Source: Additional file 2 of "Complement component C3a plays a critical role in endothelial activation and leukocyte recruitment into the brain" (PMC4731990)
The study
The authors inject bacterial lipopolysaccharide (LPS) into the brain ventricles of mice to mimic a local brain infection, and use complement-deficient mice to ask whether complement components affect how white blood cells interact with brain vessel walls and enter the brain.

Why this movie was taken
It is one of three matching recordings (wild type, C3-deficient, C6-deficient), and shows a C3-deficient (C3-/-) mouse 4 h after LPS. Intravital fluorescence microscopy of the living, anaesthetised mouse through an opening in the skull, with the dura removed to expose the pial vessels. Rhodamine 6G given intravenously labels leukocytes (bright in this greyscale image). The venules chosen were postcapillary, 30 to 70 µm wide. Single panel; no clock or scale bar is visible in the frames supplied, and the frame interval is not stated. The authors call a cell rolling if it moves slower than the red blood cells, and adherent if it stays still for at least 30 s.

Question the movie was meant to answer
How do leukocytes behave in the brain venules of a C3-deficient mouse after LPS, and how many roll or adhere?

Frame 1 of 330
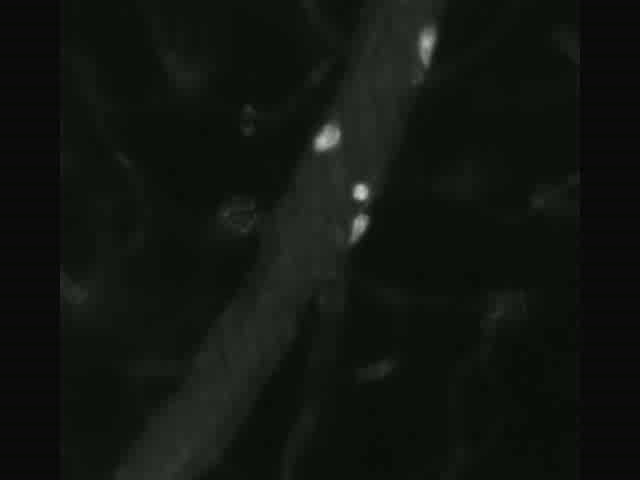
The vessel is a postcapillary pial venule, joined by a smaller branch, where leukocytes normally pass in the bloodstream with little contact with the endothelium. From other work, LPS acts through TLR4 on brain macrophages, microglia and endothelium, and the resulting TNF and IL-1 make the endothelium display selectins, ICAM-1 and VCAM-1. Selectins catch leukocytes and let them roll; chemokines then activate their integrins, which arrest them before they crawl and cross the wall. Complement could amplify this, since C3a and C5a activate endothelium and leukocytes, and iC3b is a ligand for the integrin Mac-1. This mouse cannot make C3, so it lacks C3 fragments and the usual C5 convertases, and the recording tests how much recruitment remains.

Four hours after LPS, a few leukocytes already occupy the wall zone: four rhodamine-bright cells lie along the two margins, two of them close together near the branch junction, while most of the wall is bare. Three are elongated or tapered, which suggests deformation by shear or spreading on endothelium, and one is round, as expected of a less spread cell. Endothelial capture therefore probably persists without C3, but a single frame cannot separate rolling from firm adhesion. The faint tubes outside the venule are probably capillaries and small pial vessels holding labelled blood, while a mesh-like patch beside it may be a perivascular or meningeal cell that took up dye.

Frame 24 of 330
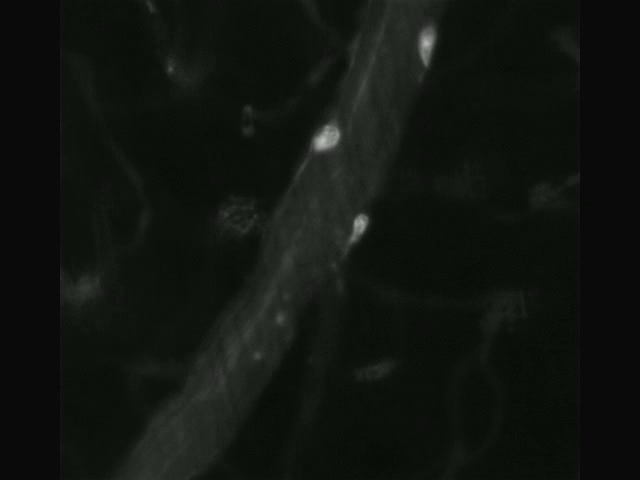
The round leukocyte rolls slowly and then loses its hold. It creeps away from its tapered neighbour along the wall by only about a tenth of its own diameter from one fresh exposure to the next, then covers almost a full diameter in one step, and is gone from the segment before the current frame. Weak, short-lived bonds, probably selectin-based, would let it creep, and release would follow if they broke faster than new ones formed, before integrins could arrest it.

Its direction, away from the branch, suggests that the branch feeds this venule and that the remaining tapered leukocyte sits just downstream of the junction. The tapered ends then point upstream, as expected of anchored cells drawn out by shear.

The other three leukocytes hold position, so they behave as adherent, although without a frame interval the 30 s criterion cannot be checked. Faint streaks in the lumen and along the wall are probably fast-flowing cells or platelets blurred during exposure. Both rolling and stable attachment thus occur without C3.

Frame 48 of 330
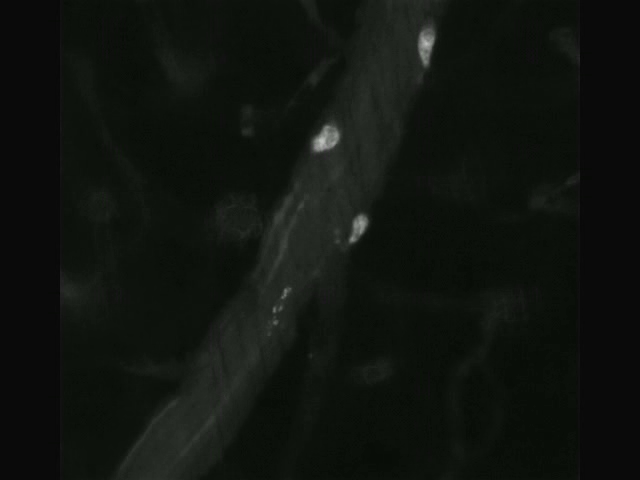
The three attached leukocytes keep their grip, and no new leukocyte settles beside them. Each stays at the same spot on the wall while fast-flowing cells, seen only as brief streaks, pass by, so the bonds withstand the shear. That fits firm adhesion, probably through activated LFA-1 or VLA-4 binding ICAM-1 and VCAM-1, routes that do not need iC3b. Their outlines look sharper and more granular now mainly because focus has shifted, so I would not read this as a change in spreading.

Where the branch joins, much smaller bright bodies appear on the wall and seem to inch downstream, some toward the tapered leukocyte; several now form a beaded cluster. They are probably platelets, which rhodamine 6G also labels, making short-lived contacts with inflamed endothelium where the two streams meet and shear may be lower. Leukocyte fragments are possible, and individual bodies cannot be followed with certainty. They should not be counted as rolling leukocytes.

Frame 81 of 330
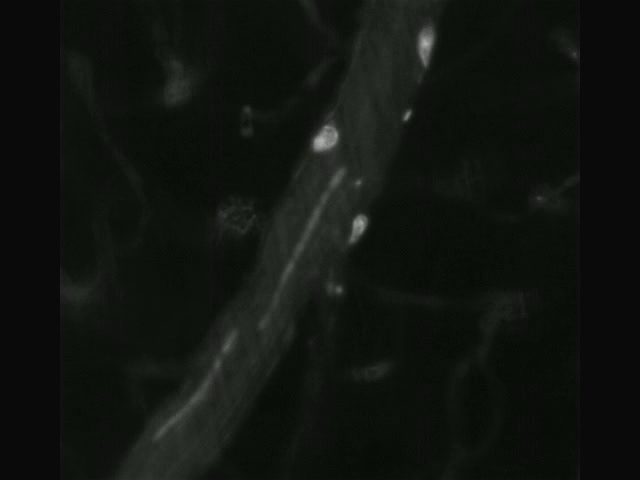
The small bodies near the branch form a contact that holds for a while and then lets go, as expected of platelets, whose early tethers and loose aggregates are reversible. The beaded group condenses around one bright focus that stays almost fixed on the wall, so it was anchored for much of this interval rather than steadily inching along. It then disappears, and is still absent now that focus has recovered, so it probably detached or dispersed. Two similar bodies then linger at the branch mouth, perhaps delivered by the branch, where small bodies also appear. Another small body now lies on the wall between two leukocytes, too small to count as a leukocyte.

The three leukocytes still do not move, which strengthens the case for firm adhesion without C3. No new leukocyte is captured or seen rolling. Long streaks in the lumen mark fast-flowing labelled cells, so flow continues and most passing cells apparently make no lasting contact.

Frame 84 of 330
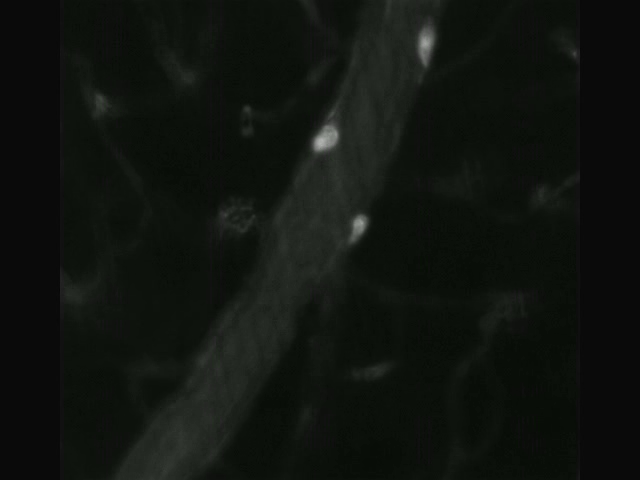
The venule's passing traffic turns over while its three attached leukocytes keep their hold. The fast-flowing cells that left long streaks in the lumen have cleared the segment in a single fresh exposure, whereas each adherent leukocyte stays at the same point on the wall. This contrast separates cells carried freely by blood from cells that are probably integrin-bound, and no passing cell has been captured.

The small bodies, probably platelets, are also no longer seen at the branch mouth, on the wall between the leukocytes or beside the tapered leukocyte. The brighter ones were probably swept away, including one that had stayed at the branch mouth through several fresh exposures, so its bond was reversible. The image is slightly softer in this exposure, which leaves the large leukocytes bright but could hide faint small bodies, so the loss of the dimmest ones, beside the tapered leukocyte, is uncertain.

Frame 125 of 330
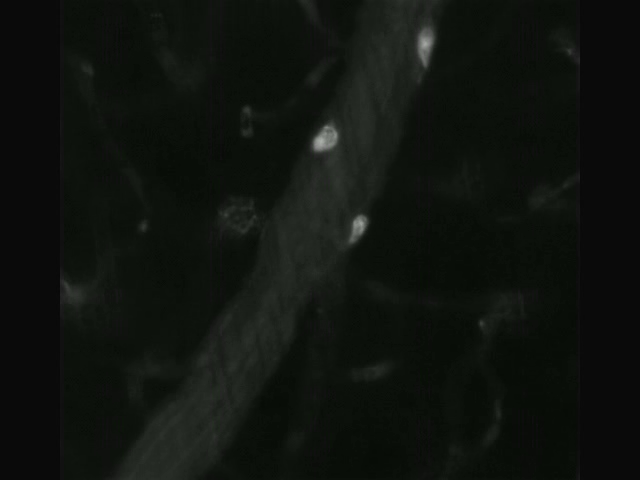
The three attached leukocytes still hold the same wall sites against continuing flow, and no new leukocyte joins them or visibly rolls. Adhesion without C3 thus looks durable in this segment, while fresh capture looks rare. One long, beaded streak runs along the bare wall just upstream of the rounder attached cell and is gone at the next look. It was probably a fast near-wall cell or a string of platelets that formed no lasting bond. Small bodies on the opposite margin, just upstream of the branch, are equally brief.

The surrounding microvessels are perfused too: bright bodies and streaks come and go along thin, curved paths beside the venule. The faint tubes there are therefore capillaries carrying labelled cells, although the fixed, mesh-like patch may still be a cell.

The darker interior of the rounder leukocyte, probably its nucleus, which takes up little rhodamine 6G, comes and goes with focus, so it does not show activation.

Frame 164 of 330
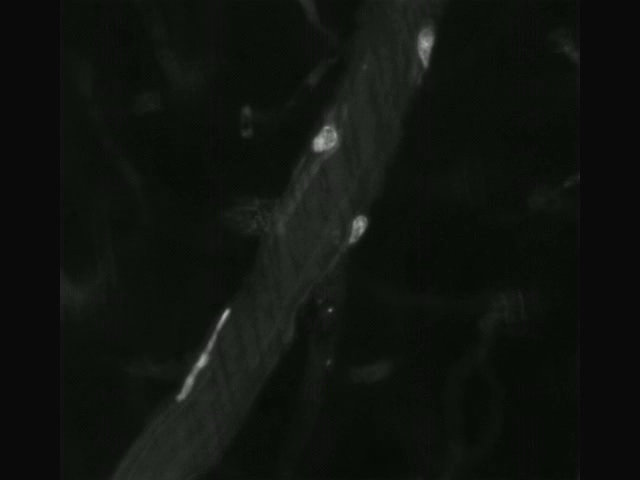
Small bodies, probably platelets, travel along the feeding branch toward the venule far more slowly than cells in the main stream, and not steadily. Several first slip backward together by about a quarter of a leukocyte diameter, then three advance by similar steps, about one diameter in all, and almost stall, while another leaves the branch mouth. Their shared reversal and restart suggest a sluggish blood column driven by a small pressure difference rather than separate tethers. Their net direction supports the branch as a feeder.

Another small body holds on the venule downstream of the rounder leukocyte. It moves most of a leukocyte diameter, then creeps only about a third of one while passing cells streak by. It is probably a platelet translocating on short-lived endothelial bonds. Faint bodies also stay beside the tapered leukocyte. The three adherent leukocytes do not move.

A short, kinked, very bright streak and, some exposures later, a longer one skim the opposite wall upstream of the junction. They are probably leukocytes passing close to the endothelium, smeared by motion; neither is seen there in the next exposure, so neither was captured there.

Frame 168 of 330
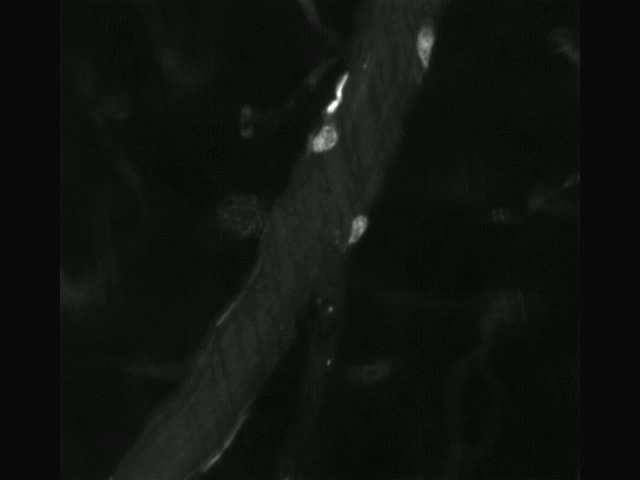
The venule's near-wall traffic turns over in a single step while its three adherent leukocytes hold. The streak on the wall upstream of the junction is gone, so that cell was not captured there. A shorter, brighter streak now lies against the same wall, just downstream of the rounder leukocyte. It may be another passing cell, or the same one moving more slowly, since a slower cell smears less and gives more signal per point; it spans about two leukocyte diameters, against about five for the streak before. Its kink need not mean that the attached leukocyte bent its path, because an equally short, kinked bright streak appeared earlier on bare wall. A brief tether is possible, because leukocytes can bind one another through L-selectin and PSGL-1 (PMC5437312), but one sighting cannot show this.

Fainter streaks along both walls upstream suggest more cells passing close to the endothelium without stopping.

Two small bodies in the feeding branch have not moved, although the main stream has changed. Both stall together, which fits very slow branch flow at least as well as two separate tethers. The creeping small body downstream of the rounder leukocyte is still on the wall.

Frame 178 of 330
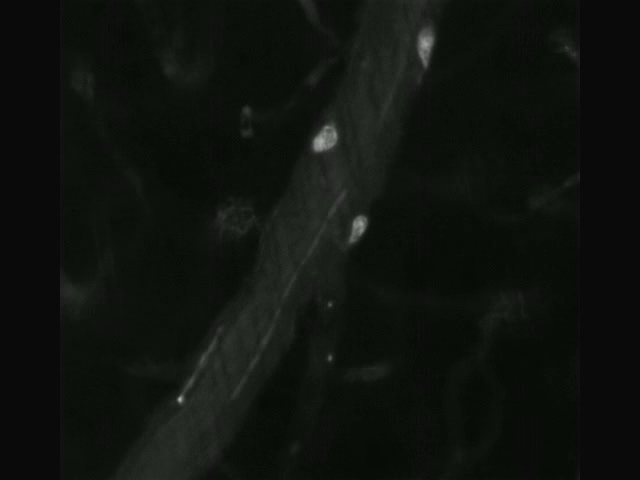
The near-wall traffic keeps renewing without adding an adherent leukocyte. The bright, kinked cell beside the rounder leukocyte is gone at the first fresh exposure, so any tether there was brief. A thinner streak then skirts the wall downstream of the tapered leukocyte and also passes, while a long streak in the open lumen marks a cell carried in the main flow.

At the wall upstream of the junction, one streak begins in a bright point at its upstream end. Given the flow direction, a cell or platelet may have paused there, then broken loose during the exposure, as a short-lived selectin or platelet tether would allow. A stationary platelet beside a passing cell would look the same.

The two small bodies in the feeding branch shift only slightly, back and then forward, and they do so together, which favours a near-stagnant blood column over separate tethers. A third appears farther up that branch. On the venule, the small body downstream of the rounder leukocyte has almost stopped but keeps its hold. The three leukocytes stay fixed: without C3, adhesion is stable but new leukocyte capture remains absent here.

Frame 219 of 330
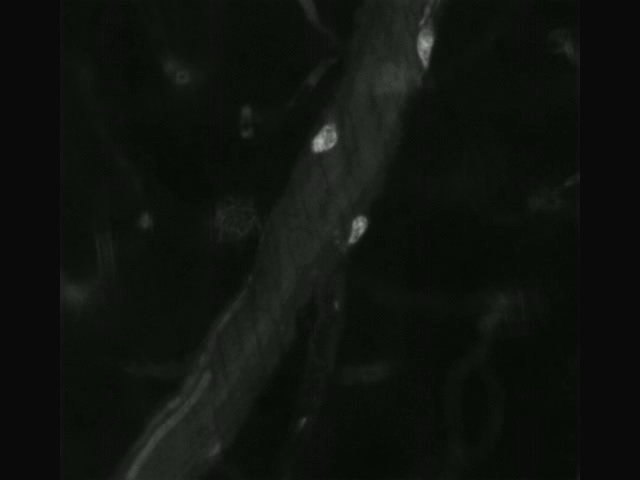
The feeding branch carries its small bodies, probably platelets, toward the venule in single file. The two that had nearly stopped start moving together and have both left the branch, while a third follows from farther up and another enters behind. Their steps lengthen and shorten at the same moments, so the flow driving the branch varies, and the bodies nearer the mouth generally cover less ground than the one behind, perhaps because the branch widens there or meets back-pressure at the confluence. Faint bodies persist at the upstream tip of the tapered leukocyte, perhaps platelets held in its wake or on its surface.

On the venule, the small body downstream of the rounder leukocyte pauses, creeps on by about half a leukocyte diameter and is then gone, as expected of a platelet whose brief bonds finally fail.

The streak with the bright point vanished by the next look, so any pause there was short. A broad, out-of-focus streak later crosses the lumen, and two thicker ones now run side by side along the wall upstream of the junction, probably leukocytes carried quickly near the endothelium. None has stopped. The three adherent leukocytes stay fixed, so without C3 the wall still holds cells, while delivery continues without new leukocyte arrest.

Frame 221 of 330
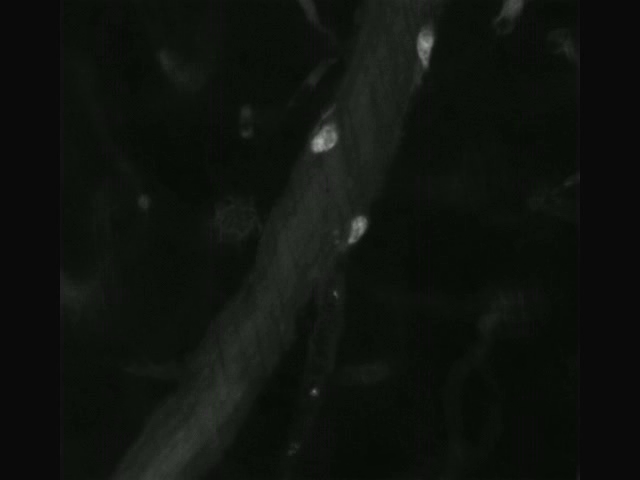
The two cells running along the wall upstream of the junction have left within a single fresh exposure, so the near-wall flow carried them on without arrest. A short, faint streak now hugs the wall just downstream of the rounder leukocyte, where the kinked cell passed earlier. It may be one of the pair or a platelet. Repeated passage here suggests that near-wall cells are steered around the attached leukocyte, but no bond is shown.

The feeding branch keeps delivering its small bodies, probably platelets, in single file. The leader advances only slightly toward the mouth, the follower covers about three times as far and narrows the gap, and a further cluster enters behind. This supports slowing at the confluence, though a weak tether on the leader would look similar.

The three adherent leukocytes and the faint bodies at the tapered cell's upstream tip stay put. Without C3, cells still pass close to the endothelium, but again none visibly rolls or arrests.

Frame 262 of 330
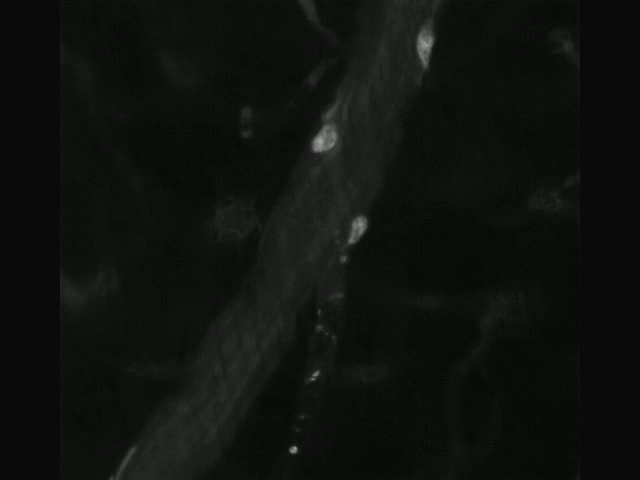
The feeding branch flows, stalls, rocks backward and then flows again, so its blood is probably driven by only a small pressure difference into the venule. The leading small body leaves for the junction, the next takes its place, and the cluster behind closes up into a beaded arc. The bodies, probably platelets, then nearly stop, and those at separate points along the branch twice shift slightly upstream together, with a small advance between, while the attached leukocytes stay fixed. They then advance again, and one probably reaches the mouth beside the tapered leukocyte. This shared rocking points to the whole blood column, not separate tethers, and adds to the slowing seen near the confluence. The arc spanning the branch may be platelets around a slow group of red cells.

The venule keeps flowing, with short-lived streaks along both walls, including one again just downstream of the rounder leukocyte. Without C3, the same three leukocytes remain adherent, and no new one is visibly captured or rolling.

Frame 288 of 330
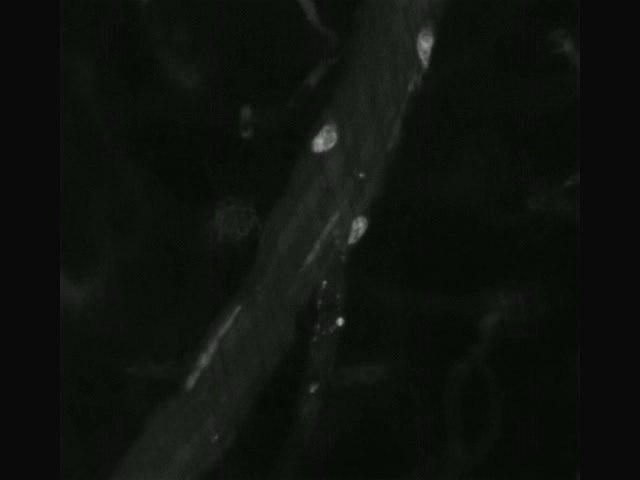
The rounder leukocyte acts as an obstacle to near-wall traffic: an intensely bright streak ends in a focus against its upstream edge, then is gone at the next look. The passing cell probably slowed or collided there, giving more signal per point, and may have formed a brief leukocyte-leukocyte tether, although overlap could add brightness. A second streak meets the same edge and also leaves, so neither contact led to capture. The three leukocytes remain attached, and fresh streaks along both walls mark cells still passing without visible arrest. One small body, probably a platelet, now appears on the venule between the tapered and rounder leukocytes.

The feeding branch repeats its stop-and-go flow. Its brightest body advances, pauses with a slight shared backward shift, then moves on as another follows, supporting a small, fluctuating pressure difference. Late on, however, the bodies nearest the mouth barely move while those behind close in, so slowing at the confluence also plays a part. Without C3, adhesion persists but visible new recruitment remains absent here.

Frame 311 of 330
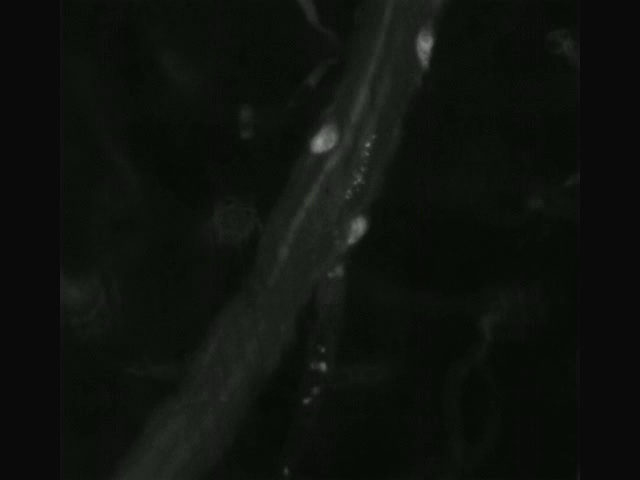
A line of small bodies, probably platelets, now holds on the venule between the tapered and rounder leukocytes, the first time so many hold together in a row here. Lasting contact by single bodies is not new: the faint ones beside the tapered leukocyte have kept their place for longer. A single body and then a few faint ones precede the line, which becomes clear midway and stays nearly in place while streaking cells pass. Its alignment with flow suggests platelets tethered on the wall facing or opposite the objective, perhaps through GPIb on von Willebrand factor strings, which inflamed endothelium can release. VWF is unlabelled, and single platelets imaged repeatedly along one path could also look beaded.

In the branch, the brightest body and its follower advance together, slip back slightly, then the column surges; the leader probably enters the venule and the follower reaches the mouth, though identities are uncertain. The leader's elongated outline changes angle, as a tumbling platelet disc would.

The same three leukocytes remain adherent. One streak touches the rounder cell's upstream edge, and a bright body briefly abuts the upstream tip of the tapered one; both pass, and no leukocyte is captured.

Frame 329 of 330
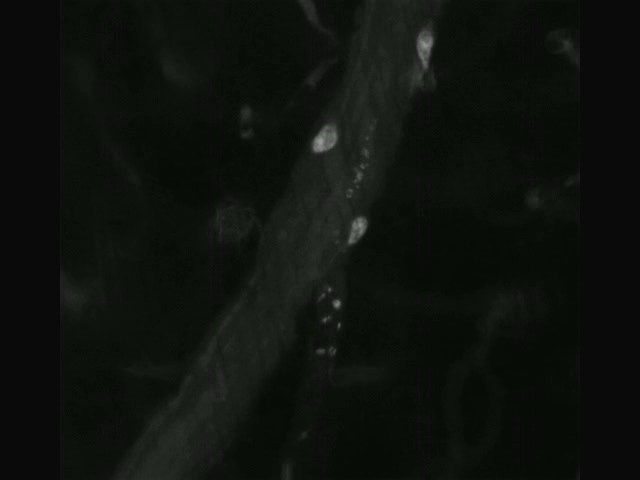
The line of small bodies between the tapered and rounder leukocytes stays anchored, with several bodies keeping their spacing and a ring-like one remaining at its upstream end. This weakens my alternative of single platelets imaged repeatedly along one path. Platelets on a VWF string still fit, but hollow-looking bodies could also be membrane vesicles or leukocyte fragments. The line's final dimming may be focus.

In the feeding branch, the bodies creep forward and then surge together toward the mouth, again suggesting variable branch flow.

Streaking cells run along both walls, and one brushes the rounder leukocyte's upstream edge and is gone by the next look. A thin streak and then a dim, irregular body abut the upstream end of the third leukocyte, farthest downstream. This may be a passing cell slowed or briefly tethered there, but the recording ends too soon to show capture.

The same three leukocytes remain adherent at the end. Without C3, this segment sustains adhesion and showed one early slow roller, but no clear new arrest; any effect of C3 needs the matched recordings.

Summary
After LPS, the inflamed endothelium of a pial venule can slow leukocytes with selectins and arrest them through integrins, as known from other work. Without C3, three leukocytes keep their wall sites from frame 1 to 329 while blood flows past, which indicates firm adhesion, probably through LFA-1 or VLA-4. A fourth, round leukocyte creeps about a tenth of its diameter per fresh exposure, then breaks away and leaves the segment by frame 24, as weak bonds failing under shear would allow. Other labelled cells pass as brief streaks near the wall and none clearly arrests, even beside the rounder attached leukocyte (frames 168 and 264). Much smaller bodies, probably platelets, interact longer: one creeps along the wall between frames 144 and 207, and a line of them holds between two leukocytes from about frame 298 to the end. A side branch feeds the venule in slow flow that repeatedly halts and slips back (first near frames 138 to 144). The file holds each exposure for three or four frames, so it contains only about 99 distinct images, and their true interval is unstated.

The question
The movie answers the question partly. In this C3-deficient venule, three leukocytes behave as adherent (frames 1 to 329) and one rolls slowly, then leaves (frames 1 to 24). I saw no clear new arrest. Streaking cells are not counted as rolling because their speed relative to red cells cannot be measured. The dim body touching the farthest-downstream leukocyte at frame 329 remains unresolved. Without a frame interval, neither the 30 s adhesion criterion nor a rolling rate can be confirmed. C3 is therefore not absolutely required for rolling or stable attachment. The matched recordings look very different: counted the same way across the field, about 58 bright bodies stay put in the wild-type movie and about 40 in the C6-deficient one, some outside the main venule, against three here. That fits fewer adherent leukocytes without C3 and no comparable loss without C6, but each genotype is one field with its own vessels and brightness, so more animals are needed.

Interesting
1. A line of small bodies stays on the venule between two leukocytes (frames 298 to 329). It could be platelets on a von Willebrand factor string. I am fairly sure it is anchored but unsure of its identity; vesicles or leukocyte fragments are possible. In vitro, C3 binds such strings and starts the alternative pathway there (PMC6508891), a step this mouse would lack. A similar but shifting line appears in the C6-deficient movie, so it is not special to loss of C3. Labelling CD41 and VWF, then blocking GPIb, would test this.

2. The feeding branch stops, backs up and surges (frames 138 to 329), with bodies far apart moving together while the leukocytes stay fixed. A small, fluctuating pressure difference could prolong platelet contact with endothelium. The variable flow is well supported; its cause is not. Velocity mapping alongside heartbeat and breathing records, with unstimulated controls, would help.

3. Near-wall cells repeatedly pass or touch the rounder leukocyte without staying (frames 168, 221, 262, 264, 274 and 304). It may act as a flow obstacle or briefly tether them through L-selectin and PSGL-1. Steering is plausible and tethering speculative, since a similar short, kinked streak also appears on bare wall (frame 148). Faster imaging with L-selectin or PSGL-1 blockade would separate them.

